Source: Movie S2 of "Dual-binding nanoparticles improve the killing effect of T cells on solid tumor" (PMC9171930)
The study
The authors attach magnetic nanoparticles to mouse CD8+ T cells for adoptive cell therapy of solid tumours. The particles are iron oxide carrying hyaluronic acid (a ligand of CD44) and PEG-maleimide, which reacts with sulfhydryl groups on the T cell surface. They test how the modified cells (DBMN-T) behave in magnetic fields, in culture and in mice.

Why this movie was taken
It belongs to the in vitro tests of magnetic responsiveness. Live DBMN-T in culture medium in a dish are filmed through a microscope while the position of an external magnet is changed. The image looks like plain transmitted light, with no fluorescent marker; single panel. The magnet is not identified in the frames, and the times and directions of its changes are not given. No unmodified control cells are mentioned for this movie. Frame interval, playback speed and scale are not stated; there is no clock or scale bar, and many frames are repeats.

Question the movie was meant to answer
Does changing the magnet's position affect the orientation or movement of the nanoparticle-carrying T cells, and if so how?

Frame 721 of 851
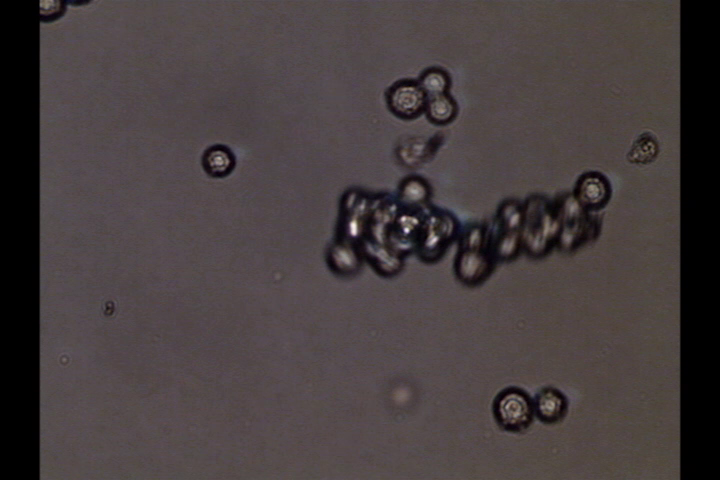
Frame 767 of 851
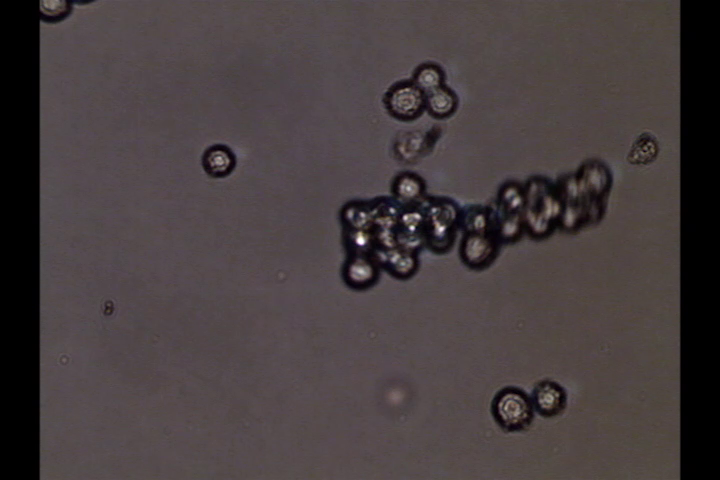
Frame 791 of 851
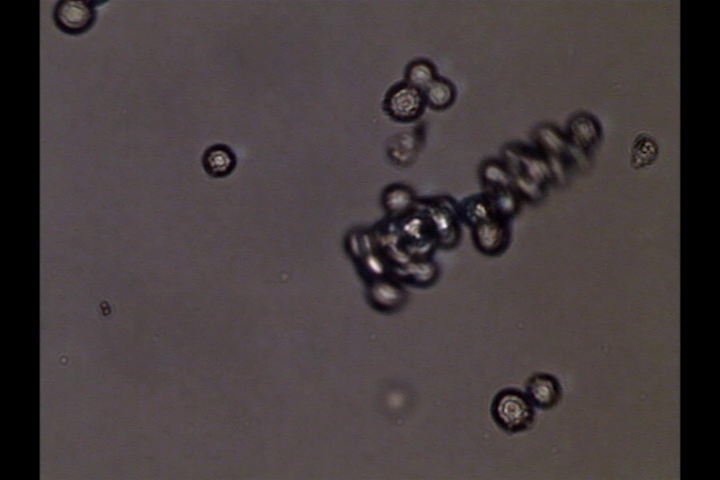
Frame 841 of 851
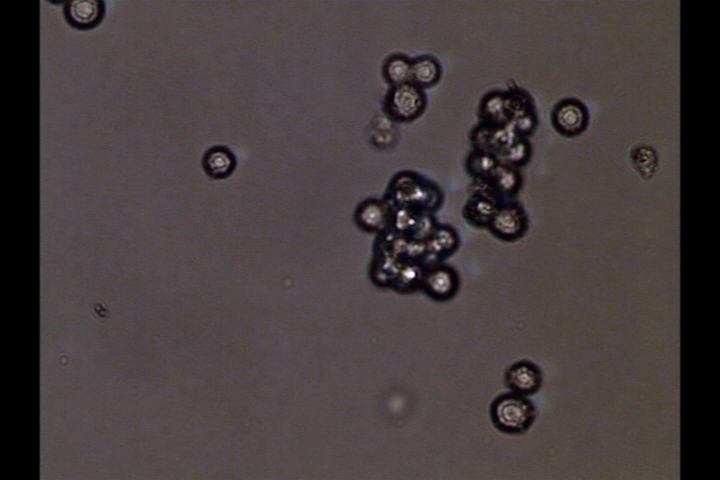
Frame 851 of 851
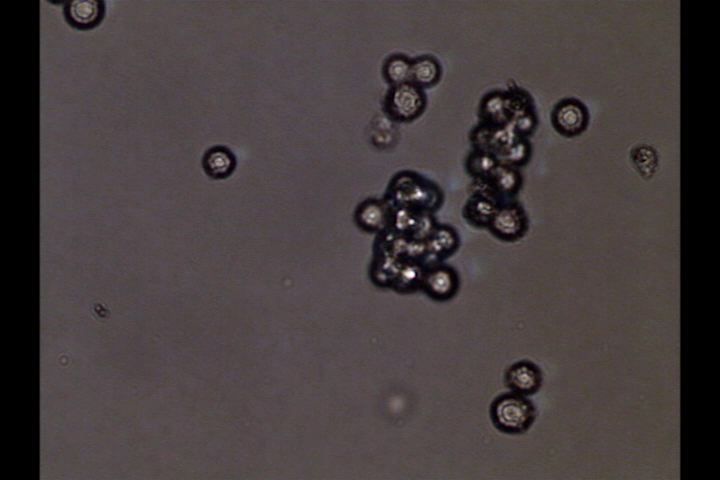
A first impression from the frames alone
Aggregate splits during a fast turn, and dark material stays mainly on the arm's side of the break. Seen: block and arm are joined at 791, a cleft is visible at 802 and a clear gap at 826–841. The arm cell facing the gap carries coarse dark granular material, while the block's former neck end looks smoother. Both pieces end nearly upright side by side. Known: magnetic chains can fragment when viscous drag in a turn exceeds link strength, and parallel side-by-side dipoles repel. Inference: a particle bridge, rather than plain cell-cell adhesion, held the neck and failed at its attachment to one partner. The turning history would then set cluster size, which matters for a cell product meant to pass through vessels.

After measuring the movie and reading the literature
Turning magnetic T-cell cluster parts at its neck
While turning to follow a magnet, one clump of nanoparticle-coated T cells came apart at its narrow neck; the turn was not clearly faster than earlier ones it survived, and the dark speckled cell beside the break was already dark long before, so neither fast turning nor a torn particle bridge is shown to be the cause.

What cannot be tested comes first: the movie has no calibrated field, clock, depth or no-rotation control, and it shows one break in one aggregate. The cause is therefore untested, and the one comparison available does not favour a simple answer.

T cells carrying magnetic particles turn here as a clump: a compact block and a long arm joined by a narrow neck. The clump really does come apart. The picture refreshes only about every 12 file frames, but the junction is 25 px wide at 791, under 15 px at 803 and gone at 815; the gap then settles near 14 px. It is as bright as bare medium. In the break step the block turned 25 degrees and the arm 16; just before, they had turned together.

Was the turn unusually fast? No. Two small free objects serve as rough compasses. They turned 14.7 and 13.5 degrees in the break step, but 16.5 and 18.4 degrees in an earlier step that the same, equally narrow neck survived. One compass suggests that the steps leading up to the break made an unusually long sweep; the other shows larger sweeps earlier without a break. I withdraw the idea that a sustained sweep was the trigger. The neck shows no steady thinning beforehand. A single cell at the arm tip was also stretched on a strand and dropped in this turn, so extra load is possible but unproved.

The particle-bridge reading is not supported. The dark speckled cell at the broken face is the same cell, about equally dark, some 300 frames earlier, and its densest clump faces away from the break. It is darker than the opposite cell after the break, but not more textured, and another block cell is nearly as dark. Nothing identifies the dark matter as particles. One obvious dark stalk earlier in the movie kept its cluster attached during a turn. A thin or out-of-plane thread at the neck remains possible.

Repulsion between parallel pieces probably did not start the split: the pieces lay nearly end to end when they parted, and the gap did not grow once turning stopped (hand calculation).

The paper reports only rotation for this movie. Figures 1, 3, 6 and Scheme 1 show no splitting; the supplement's legends mention none, but its images could not be displayed. Movie S1 cannot test it. PMC6265696 already describes a rotating iron oxide aggregate fragmenting into two through weak cohesion. What is left is one example in a T-cell clump, passive parting at a weak junction being the likeliest account (about 0.6).

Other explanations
(1) A particle bridge held the neck and failed at one attachment (first reader): about 0.15 for a bridge of any sort, below 0.1 that the film shows where it failed. For: dark granular cell at the broken face; the paper's Fig. 6A shows a T cell-particle-tumour cell bridge; the arm cell remains darker than the block neck cell after the break (0.55-0.57 against 0.34-0.36). Against: that cell was dark 300 file frames before; densest clump on its far side; no strand seen in the gap. One visible dark stalk elsewhere (277, grey 1-10) kept its cluster attached through a turn (1 of 1). No iron stain, so dark material is not shown to be particles.
(2) Gradual weakening or ageing of the contact, or a change of height or surface sticking, unrelated to turning rate: about 0.2. Survival of earlier equal or larger turns favours it; no steady thinning of the neck does not help it. Not testable in one focal plane.
(3) Side-by-side dipole repulsion caused the split: about 0.05. Hand calculation from a check: centroid line about 10-13 deg from the arm axis at 791-803, where aligned dipoles attract, and about 44 deg only afterwards. Gap did not grow at 827-851. Assumes point dipoles and field along the arm.
(4) No real split, only focus or blur: below 0.05; gap persists in sharp frames. An out-of-plane thread is not excluded.
(5) Cell adhesion or magnetic attraction as the holding force: not separable. Focus may add to the smooth/granular contrast.

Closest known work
Nearest: PMC6265696 (opened): iron oxide rods in a rotating field; 'due to the cohesive force of the aggregate not being strong enough, sometimes, the aggregate fragmented into two parts'. Same: a turning magnetic aggregate becomes two. Differs: particles only, continuous rotation. Left as new: one example in a T-cell clump under a moved magnet.
PMC6425453 (opened): bead chains; mentions chain fragmentation by collision with the surface and disassembly on field removal. No cells.
PMC8708609 (opened): particle swarms split and merge as the field changes. No cells.
PMC13464482 (opened): magnetic dendritic cells form chain-like and ribbon-like clusters; no breakage in passages read.
PMC8394404 (opened): SPION-loaded cells tend to aggregate; clustered surface particles may detach. No rotation.
Ten searches of open titles and abstracts found no paper on break-up of magnetised T-cell clusters in a turning field.

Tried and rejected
Break step as the fastest turn: rejected by both compasses. Longest sustained sweep as the trigger, which I first proposed from the doublet alone: withdrawn; the debris compass shows larger earlier sweeps, and the doublet's 50.7 deg window extends beyond the break. Narrowed neck as sufficient: rejected, equally narrow at 671-731 and intact. Dark asymmetry made by the break: rejected. Continuing repulsion after 827: none. Strand in the gap: none seen; the same grey-level reading finds the stalk at 277.
Compass limits: from 767 to 851 the doublet turned 56 and debris 57 deg, arm 64 by registration or moments, block 76-78, so the compasses are not exact field pointers.
The first automatic block/arm cut was misplaced in some frames (503-551, 599-659, 707-719) and was replaced by shortest chord. Block registration at 719-731 (r 0.49) is unused.

